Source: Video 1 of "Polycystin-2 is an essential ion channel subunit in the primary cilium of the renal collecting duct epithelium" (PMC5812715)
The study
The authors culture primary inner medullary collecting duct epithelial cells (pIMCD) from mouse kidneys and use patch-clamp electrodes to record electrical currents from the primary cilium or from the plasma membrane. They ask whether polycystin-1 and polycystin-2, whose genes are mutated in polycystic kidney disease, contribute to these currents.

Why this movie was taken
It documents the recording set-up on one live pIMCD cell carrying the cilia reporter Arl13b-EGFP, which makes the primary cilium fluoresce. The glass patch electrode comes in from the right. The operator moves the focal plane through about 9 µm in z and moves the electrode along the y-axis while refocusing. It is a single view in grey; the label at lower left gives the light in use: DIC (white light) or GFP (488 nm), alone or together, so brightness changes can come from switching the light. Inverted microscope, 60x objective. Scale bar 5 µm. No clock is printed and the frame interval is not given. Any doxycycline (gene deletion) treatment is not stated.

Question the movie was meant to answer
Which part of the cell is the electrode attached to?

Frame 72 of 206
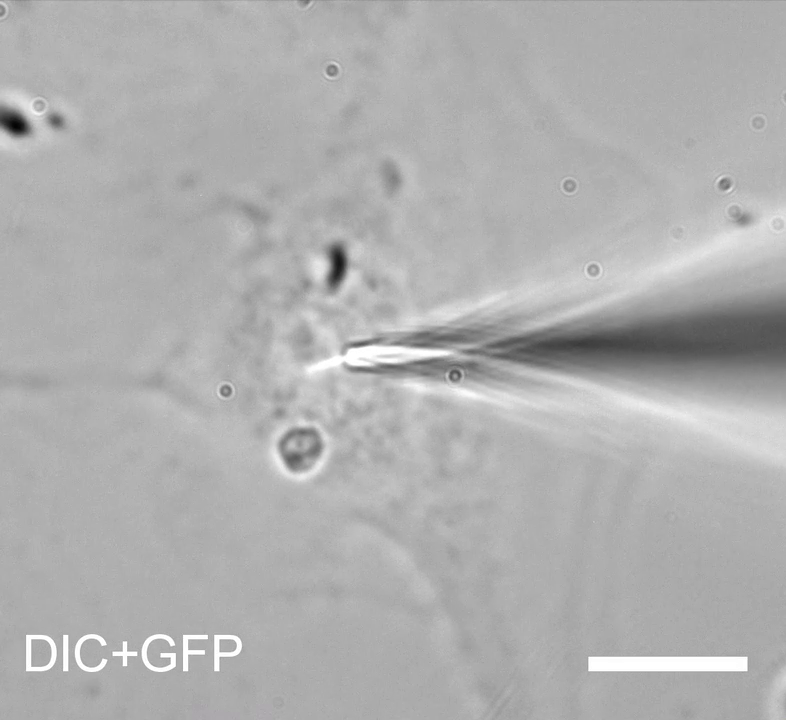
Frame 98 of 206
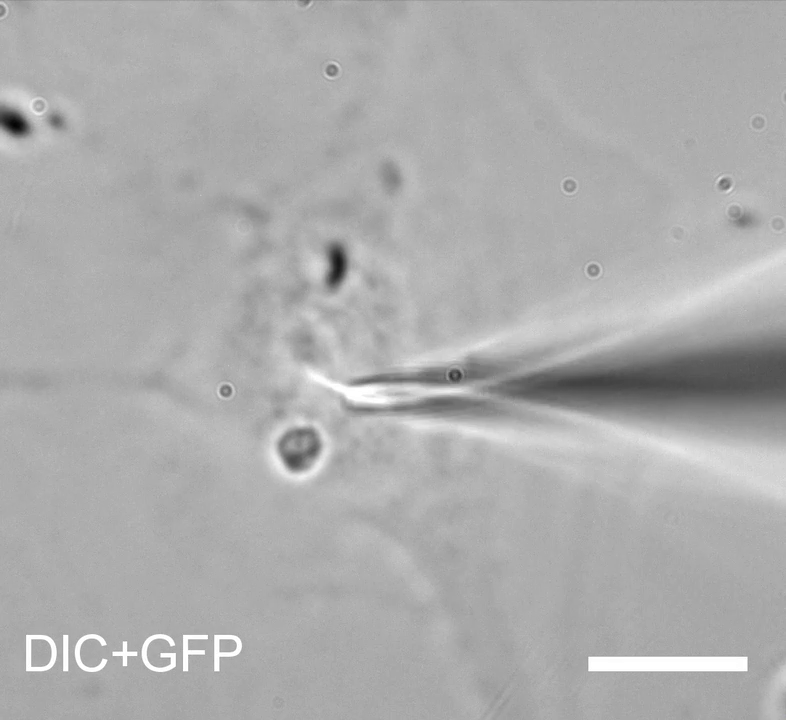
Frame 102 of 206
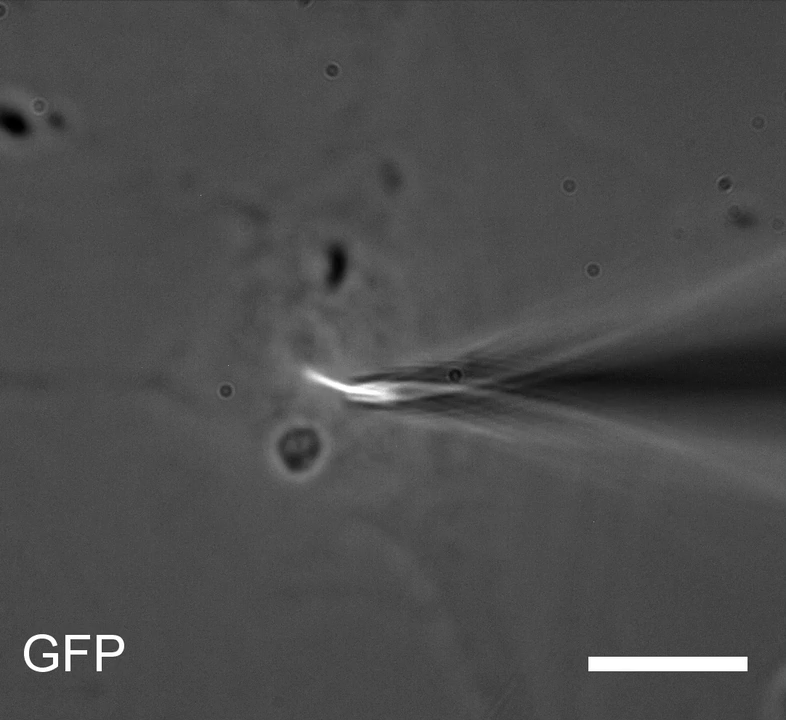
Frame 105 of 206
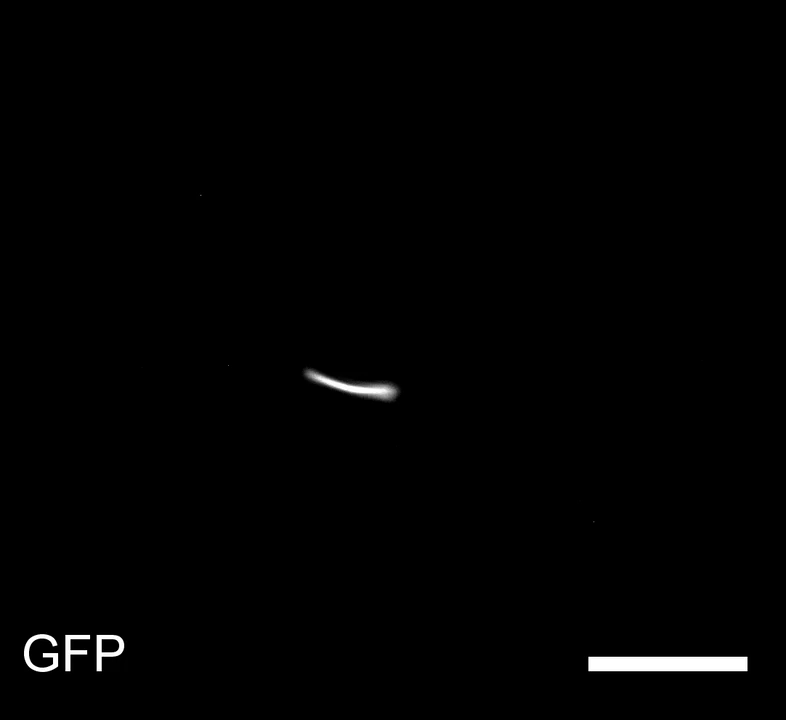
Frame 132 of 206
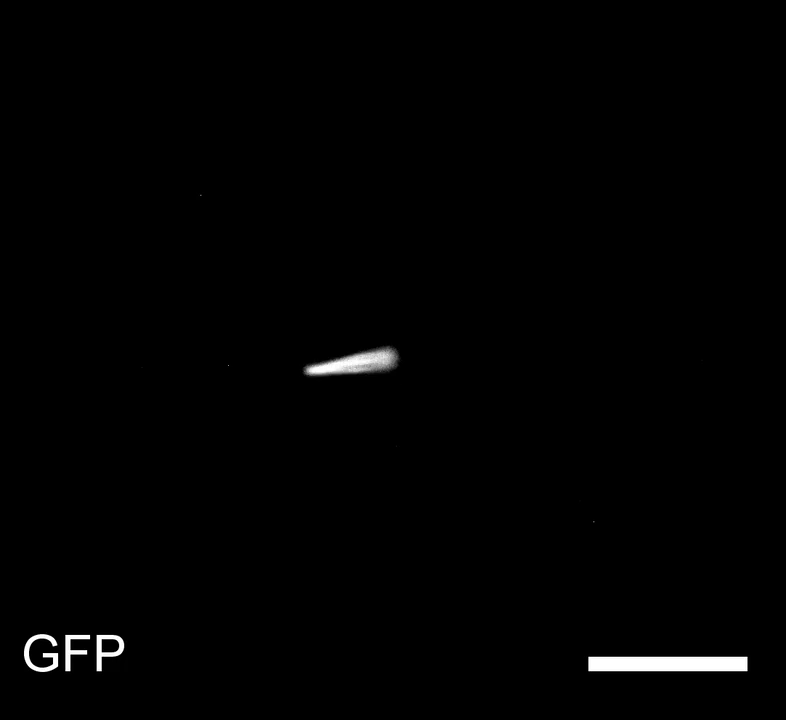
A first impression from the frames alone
The cilium rotates at its base instead of bending there: curvature has one sign and concentrates near the glass. Seen: during the lateral sweeps (frames 87-98, 122-127, 139-145) the exposed Arl13b-EGFP rod changes angle by tens of degrees while its cell-side end stays almost in place. At frames 139-145 this part is nearly straight and the bend sits near mid-length. No opposite curvature appears at the base, so there is no S shape. Established: an elastic rod clamped at an upright or fixed angle at its base and guided at the other end should bend at both ends, whereas a pinned rod bends only near the guide. Inference: the basal body and surrounding cortex behave as a soft rotational hinge compared with the axoneme. Much of a cilium's apparent flexibility could then lie in the cell's anchor, which matters for where a bending cilium stresses its membrane. Caveat: a bend in z or just below the labelled end would not be seen.

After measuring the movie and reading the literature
Towed cilium swings about a fixed foot
In the one kidney-cell cilium filmed, dragging the tip sideways makes the part near the cell swing as a straight stick about one point, but a flat view cannot tell a soft hinge from a firmly rooted upright cilium leaning different ways.

What cannot be tested comes first: the movie has no side view, no calibrated height and no basal-body label, so whether the foot of the cilium turns is unknown. Everything below concerns one cilium.

The first reader saw that, as the electrode tows the tip sideways, the part near the cell turns as a straight stick and the bend sits near the glass. That is there. The cell-side tangent swings from -35 to +43 degrees, and lines through it in 11 distinct images meet at one point, within 0.6 pixel in 10 of them, just behind the visible end. The visible end itself moves about 0.3 um. On the up tow, 4 of 4 images change direction by 1.5 degrees or less in the first 25 pixels (0.8 um); in 5 of 5 downward images the bend has one sign but is more spread out, up to a third of it in those 25 pixels. Long holds are repeated frames.

The step to a soft hinge does not follow. It assumes a rod lying in the image plane, but a cilium stands up from its cell. If its foot is clamped upright, it leans whichever way it is pulled, and its projection simply turns about the foot. In a 3D simulation this gives no S-shape. Fitted to four images, the upright clamp leaves errors of 0.6-1.1 degrees; the free hinge leaves 2.7-3.0 on the two upward images and 1.2-1.3 on the two downward ones. A foot clamped near the image plane fits badly in all four (3.7-5.4), and the tracer would have seen its reversal, so that version is excluded.

The fits do not prove an upright clamp. Their best heights disagree between the tows (2.5, at the grid edge, against 0.5 um), and a partly compliant spring was not fitted. Supporting a vertical component, foot and electrode mouth sharpen at different focus steps, the foot is a compact blob at deep focus, and projected length grows 12% on the largest tow, though sliding or focus could do this too.

The paper describes the towing only as proof that the seal is on the cilium tip. Figs 4A, 5A and 6A show bent patched cilia in one position each; Fig 7 and its supplements do not measure shape. No other opened movie tows a cilium.

Base rotation is already published: rigid-body and hinged shapes in flow, a nonlinear rotational spring, and a trapped tip with basal stiffness. The observation is real, its mechanical reading is undecided, and the idea is known.

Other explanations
1. Soft rotational hinge, as the reader proposed: about 30% that basal compliance contributes appreciably here. For: single pivot, no S; pin fits the 2 downward images nearly as well (1.2-1.3 deg). Against: worse in the 2 upward images (2.7-3.0 against 0.6-1.1 deg). Partial compliance (a rotational spring) was not fitted.
2. Upright or slightly tilted clamped foot seen in projection: about 50% as the main cause. For: a check, 4 of 4 images. Against: true tilt unmeasured; 30 deg tilt already fits less well.
3. Bend hidden in the last 0.2-0.3 um or below the visible end: about 20%; overlaps with 2.
4. Foot clamped in or near the image plane: rejected (about 3%); rms 3.7-5.4 deg in 4 of 4 images, and the tracer detects the reversal in simulation (tilt 85, height 0.5: 42 to 60 deg over arc 5-20).
5. Drift, tracing or display artefact: rejected (about 2%), debris still.

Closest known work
Nearest opened: PMC3555858 (meeting abstract, Jacobs 2012): 3D imaging of cilia in flow shows smooth bending, rigid-body rotation and hinged or kinked shapes, with a model including base rotation. Same: base rotation against axoneme bending. Differs: flow, 3D.
PMC8552149 (passages; review): Young et al. 2012 modelled the anchorage as a nonlinear rotational spring; Downs et al. included base rotation.
PMC7105448 (passages): trapped cilium tip, generalised cantilever with basal rotational stiffness J and basal motion; cites prior spring models and micropipette bending. Differs: small fluctuations.
PMC3443787, PMC3999481, PMC4321243 were tried and are not in the open collection.
Left as new: only the form of the load, a large pipette tow of one patched pIMCD cilium; no new mechanism is shown.

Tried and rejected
Stage drift as the source of the pivot. Held frames counted as independent (duplicates). In-plane clamped foot. Repeat in videos 2 and 3 (no cilium towed). Height from the 9 um focus sweep: no per-frame z, GFP saturated with DIC. Fitted height as a measure of tilt: inconsistent between up and down tows. My first comparison put the guide exactly at the mouth with fixed free length; that made the free pin look much worse (57 falling to 32 deg in the first 30 px) than the fitted one, so a check replaces it.

